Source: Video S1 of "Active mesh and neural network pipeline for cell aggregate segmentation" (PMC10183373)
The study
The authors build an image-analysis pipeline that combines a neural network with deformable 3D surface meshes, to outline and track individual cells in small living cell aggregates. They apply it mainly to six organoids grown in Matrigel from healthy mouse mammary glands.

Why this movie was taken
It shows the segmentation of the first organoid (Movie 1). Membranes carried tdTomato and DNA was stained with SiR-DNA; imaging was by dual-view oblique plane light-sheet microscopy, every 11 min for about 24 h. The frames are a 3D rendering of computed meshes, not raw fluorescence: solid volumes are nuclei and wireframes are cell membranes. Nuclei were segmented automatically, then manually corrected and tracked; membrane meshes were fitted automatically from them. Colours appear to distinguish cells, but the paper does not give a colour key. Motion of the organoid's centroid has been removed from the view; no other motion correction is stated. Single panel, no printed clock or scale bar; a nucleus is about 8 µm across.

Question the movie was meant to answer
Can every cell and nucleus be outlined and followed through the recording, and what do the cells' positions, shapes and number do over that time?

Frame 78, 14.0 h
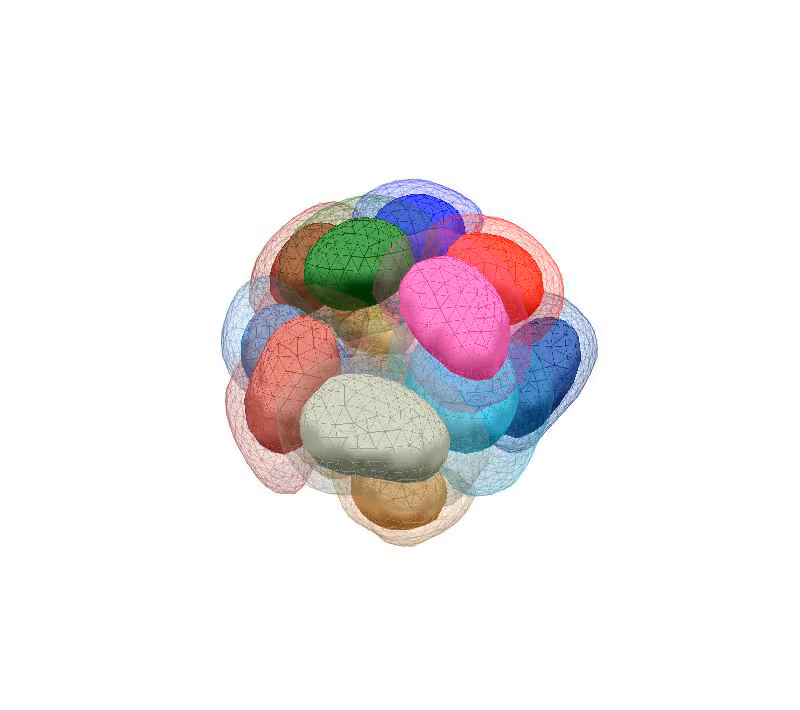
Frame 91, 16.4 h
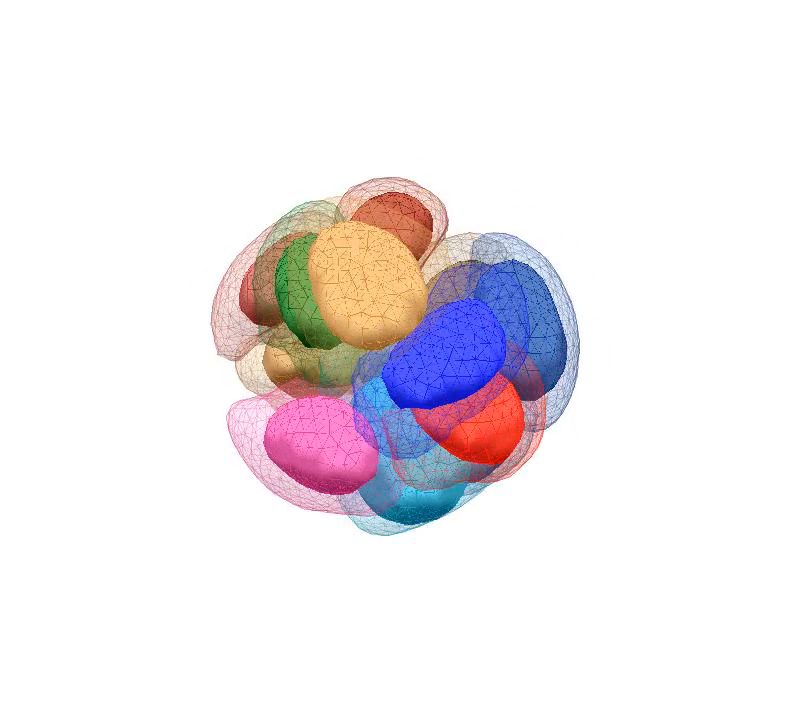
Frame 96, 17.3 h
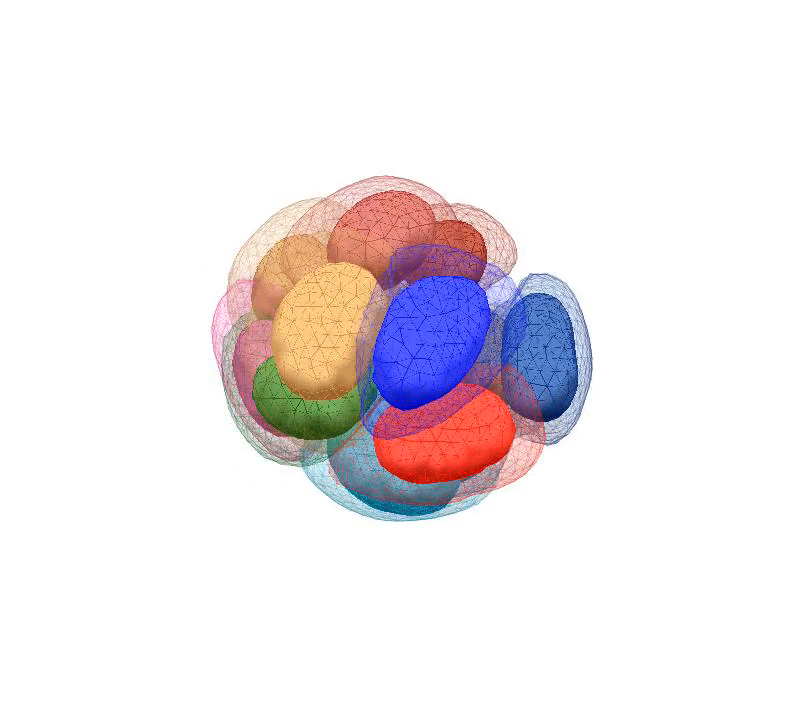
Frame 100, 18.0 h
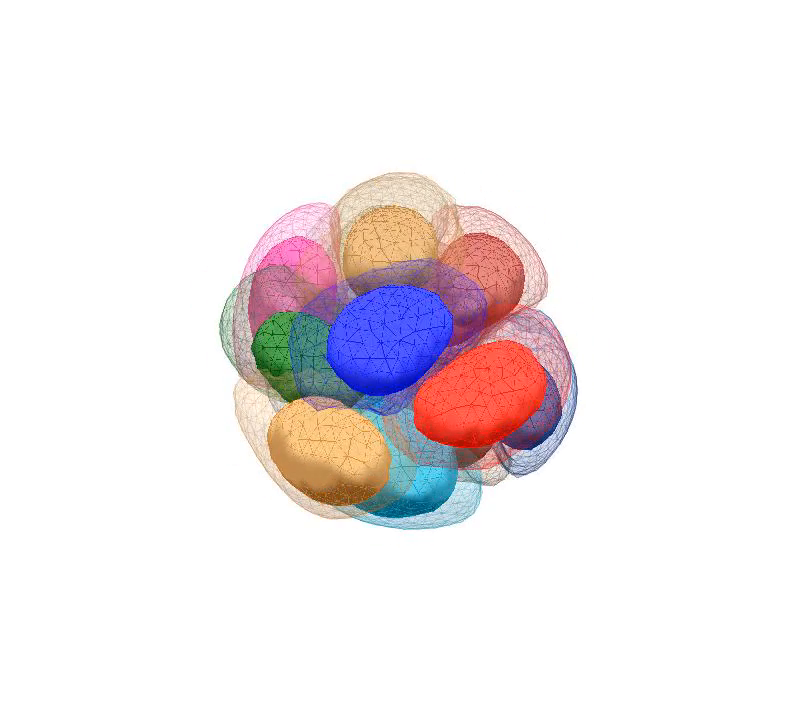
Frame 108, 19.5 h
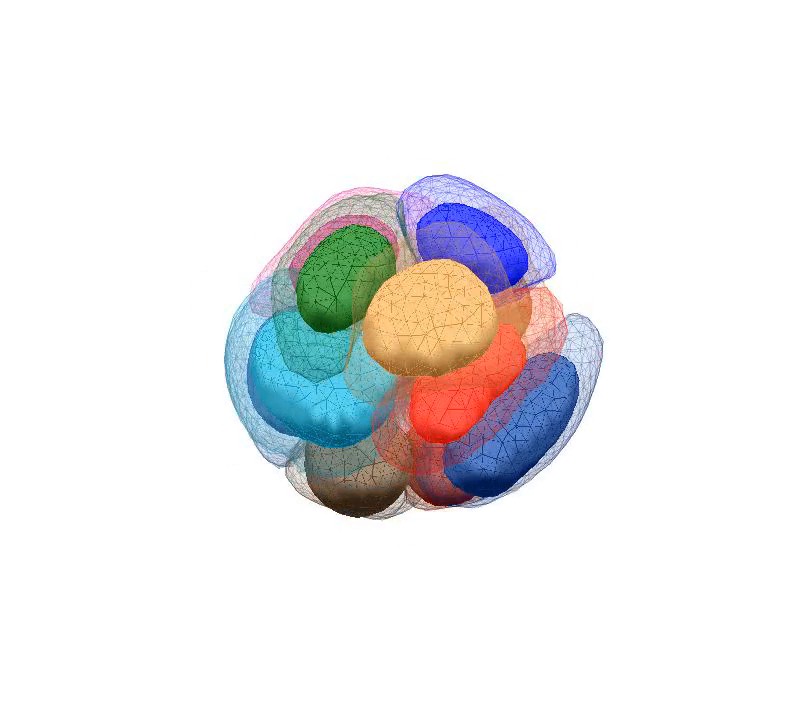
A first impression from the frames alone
Collective turning looks run-and-pause: two near-pauses come before new roll directions, including a reversal. Seen: turning falls to about 25-30° per hour at 14.0-15.3 h and again at 16.4-18.2 h. The first pause separates a mostly sideways roll from an oblique downward roll. The second separates that downward roll from an upward one lasting about two hours, before turning climbs back near its early peak. Known: small mammary clusters can rotate coherently, and alveoli of human organoids rarely reverse (PMC10903482, as cited in the notes). Inference: the cells' front-rear polarities may lose alignment, average out, then realign in a new direction, like run-and-tumble for a multicellular object. Caveat: the axis also drifted without a pause at 3-6 h and at 20.6-21.6 h, so pauses are not required for every direction change.

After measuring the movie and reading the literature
Tiny mammary organoid slows, then rolls back
A ball of 13 mouse mammary cells rolls as one body for a day, slows several times and once swings its roll through about 130 degrees, but one such event does not show that pausing resets the direction, and randomly wandering rotation would look the same.

What cannot be tested comes first: these are rendered meshes, so cell polarity, gel movement and the hidden nuclei are out of reach. The proposed cause is therefore untested, and the one test of its pattern came out against it.

The organoid has 13 cells, none dividing, and rolls as one body. Two independent estimators show a fast early roll (117 and 96 deg/h at 3-8 h) and dips to 35 and 30 deg/h at 14-15.3 h and to 41 and 19 deg/h at 16.4-18.2 h. Synthetic rotations were recovered to half a degree per step when the assumed radius was right. Other dips at 0-2 and 8.5-10.2 h were overlooked by the first reader, and the late roll does not regain the early peak.

Only one of the two named dips comes before a near-reversal. Across the second, roll direction swings by 131-136 degrees, with bootstrap limits of 108-157; nuclei visibly descend in frames 88-94 and climb in frames 98-106. Across the first, the change is 27-34 degrees, or up to 60 with shorter windows. The second dip is a weak, wobbling roll and not a stop.

Slow gaps do carry larger turns than fast ones (69 versus 34 degrees). A smoothly wandering vector does this whenever it passes near zero, and surrogates with the same spectrum match it (p=0.28 and 0.6). None of 5 organoids exceeds its surrogates. Counting events, turns above 90 degrees follow 3 of 9 slow spells and 10 of 63 fast gaps. That leans towards the reader's idea but is small and uneven; two of the three come from S2, where half the fast gaps also turn. The surrogate test finds two thirds of simulated run-and-pause series, so a weak effect remains possible.

Do cells disagree during dips? The non-rigid share of motion rises when rotation is slow, as the reader's idea predicts, but its absolute amount does not (5.4 versus 6.7 px per step). This does not separate cells slowing together from cells cancelling.

Direction persists in S4 and S6 and wanders in S2 and S3, where cell number grows. The fits there are poorer, so this is only a lead.

The source paper followed solid rotation for its co-rotating videos, but the text and Figures 2, 5, 6 and 7 report no axis or pauses. Human mammary spheroids already show a commonly stable axis with random reorientations, and human mammary branches pause before reversing. What remains is one further example in a very small primary cluster.

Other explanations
(1) True multicellular run-and-tumble: polarities lose alignment, cancel, then realign. About 15%. For: one dip before a 131-136 deg swing; the non-rigid share of motion rises when rotation is slow (residual/total versus speed, rank correlation -0.69), as loss of alignment would give. Against: no excess over surrogates; and the absolute non-rigid motion does not rise (median 5.4 px/step in the slowest third of steps, 6.7 in the fastest), while total motion falls from 25 to 10 px. A constant residual would itself make the share rise, so this does not decide between cells slowing and cells cancelling. Polarity not imaged.

(2) Cell rearrangement (or division in other organoids) redirects the roll. About 10%. For: neighbours rearrange in the co-rotating view between frames 78 and 98; direction is least persistent in S2 and S3, whose cell numbers rise, and most in S4 and S6, with constant or nearly constant numbers. Against: Movie 1 keeps 13 cells; S2 and S3 have the weakest fits (0.89, 0.90), so low persistence may be measurement. No timing test was made.

(3) Gel, stage, rendering or tracking fault. About 5%. The second stated refuter, Matrigel or stage movement, cannot be tested here. Against: a translation cannot roll nuclei across the face; two estimators agree; motion looks continuous in frames viewed. The paper states 135 time points and the file has 133, so some may be missing.

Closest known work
Nearest: PMC10039078 (passages read). Human MCF10A spheroids of order 100 cells; stochastic global rotation, fitted 3D angular velocity, axis commonly stable with random reorientations, and a polarity-alignment model. Same phenomenon; different cells, size and gel. Its supplement with the reorientations was not seen.

PMC10903482 (passages read). Human mammary organoids: alveoli reverse in 5% of events; in branches, back-and-forth motion is interrupted by short motionless phases and then reversal. Same pause-reverse pattern but in branches.

PMC7903752 (passages read). Tracked rotation of pancreas and cholangiocarcinoma organoids; no axis reversal in those passages.

PMC4686989 (abstract only). Model of coherent rotation from polarity following velocity.

Tanner 2012 and Wang 2013 could not be opened and are not used.

Left as new: one measured slowing and near-reversal in one 13-cell primary mouse cluster.

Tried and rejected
Raw frame difference dropped: wireframe rendering makes it nearly flat. Two scripts returned nothing and were rerun smaller. The raw slow-versus-fast contrast was not accepted alone because surrogates reproduce it. The rank-correlation test is uninformative (5% detection on synthetic run-and-pause). My first draft said the first dip changed direction no more than fast stretches and that S2 and S3 turn without slowing; both were too strong, since the first angle depends on the window (27-60 deg; fast-gap median 35-47 in Movie 1) and S2 has two slow spells before large turns. Tracking all 13 nuclei in 3D was not possible: only the front face is visible and colours repeat.

